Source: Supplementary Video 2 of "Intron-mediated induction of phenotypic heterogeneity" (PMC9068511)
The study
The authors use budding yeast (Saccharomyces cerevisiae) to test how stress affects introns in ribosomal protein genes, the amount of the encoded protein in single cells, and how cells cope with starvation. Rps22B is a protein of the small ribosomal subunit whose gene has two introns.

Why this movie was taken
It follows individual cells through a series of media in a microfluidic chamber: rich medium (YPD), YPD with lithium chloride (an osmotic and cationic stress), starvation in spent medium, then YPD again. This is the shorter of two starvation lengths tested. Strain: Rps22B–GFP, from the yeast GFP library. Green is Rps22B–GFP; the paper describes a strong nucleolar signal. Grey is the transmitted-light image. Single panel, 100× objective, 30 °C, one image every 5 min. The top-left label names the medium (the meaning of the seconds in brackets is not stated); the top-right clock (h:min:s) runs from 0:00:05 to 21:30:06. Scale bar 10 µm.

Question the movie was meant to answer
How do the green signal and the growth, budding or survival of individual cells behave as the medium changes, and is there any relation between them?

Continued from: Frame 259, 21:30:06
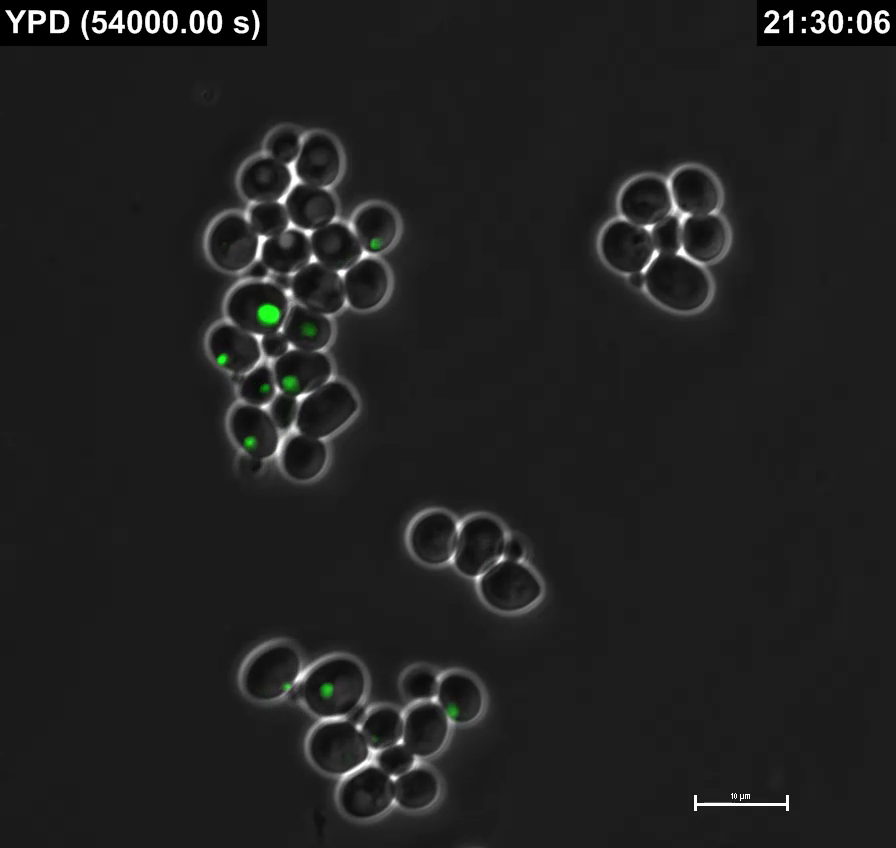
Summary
Yeast assemble Rps22B into young ribosomal subunits in the nucleolus, so the visible GFP mainly reports that pool rather than finished ribosomes. In YPD (0–3:00), five cells became budding families; buds started dark and gained a spot when the nucleolus divided, about 40 minutes later in the fastest cells and 60 in the slowest. In lithium (3:00–7:00), growth slowed (area doubled in roughly 3.5 hours instead of 2.3) and nuclear division took 40–90 minutes. Nucleolar spots rose from twelve to twenty-one by 6:00, but total signal stopped rising at about 4:30 and then fell in three families while the pair's cluster stayed bright. In spent medium (7:00–15:00), growth stopped and signal halved within about ten minutes, the last vanishing by 10:25; without growth or partitioning, reduced supply with continued export or turnover probably explains the lasting loss, perhaps after rapid acid quenching of GFP. After YPD returned at 15:00, two cells refilled their nucleoli by 15:45 and 16:05, and the first budded at about 17:45. Others recovered hours later, some budding while dark. The tapered family enlarged by about 18% without signal or new buds.

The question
The movie answers partly. Rps22B–GFP stayed high in YPD, diverged between lineages in lithium, disappeared in starvation and returned in only some cells. The two early recoverers were among the brightest nucleoli at 7:00 and the last to fade, and their lineages led proliferation (19:05, 21:30). The relation is loose: other cells bright at 7:00 recovered weakly or stayed dark, while the lowest family's nearly dark upper-left cell budded before regaining signal, and the isolated family budded without any. Renewed signal therefore accompanies vigorous recovery but is not required for growth. Survival hardly differs here, because every family grows again and no cell visibly lyses. In the paper's longer-starvation movie, no clear signal or proliferation returns in over five hours of refeeding and some cells turn pale, so starvation length probably matters. Few related cells in one movie cannot show cause.

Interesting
1. Some cells bud or grow without a visible nucleolar pool. Rps22A or old ribosomes may sustain them, or Rps22B may be below detection. The growth is clear; the cause is a guess. Tagging Rps22A as well, using more sensitive imaging and deleting each gene would test it.

2. In lithium, nucleolar signal fades in three families while the pair's cluster stays bright. Splicing of RPS22B may differ between cells: Rps22 protein represses this gene through its 5′ UTR intron (PMC7732827). Lithium can also block 5′–3′ exoribonucleases through pAp (PMC3629146), which could disturb ribosomal RNA processing. I am fairly sure of the divergence and unsure of the mechanism; focus contributes in single cells. Z-stacks, single-molecule RNA FISH for introns and an intronless RPS22B strain would help.

3. Several tiny buds stop growing at the starvation switch; one in the pair's cluster resumes after refeeding, while those on the tapered and isolated families stay small although neighbouring cells grow. Arrest after commitment to division may be reversible only if the mother restores enough ribosome production. The contrast is clear, but the numbers are tiny. A cell-cycle marker such as Whi5, a viability dye and longer refeeding across many cells would test this.

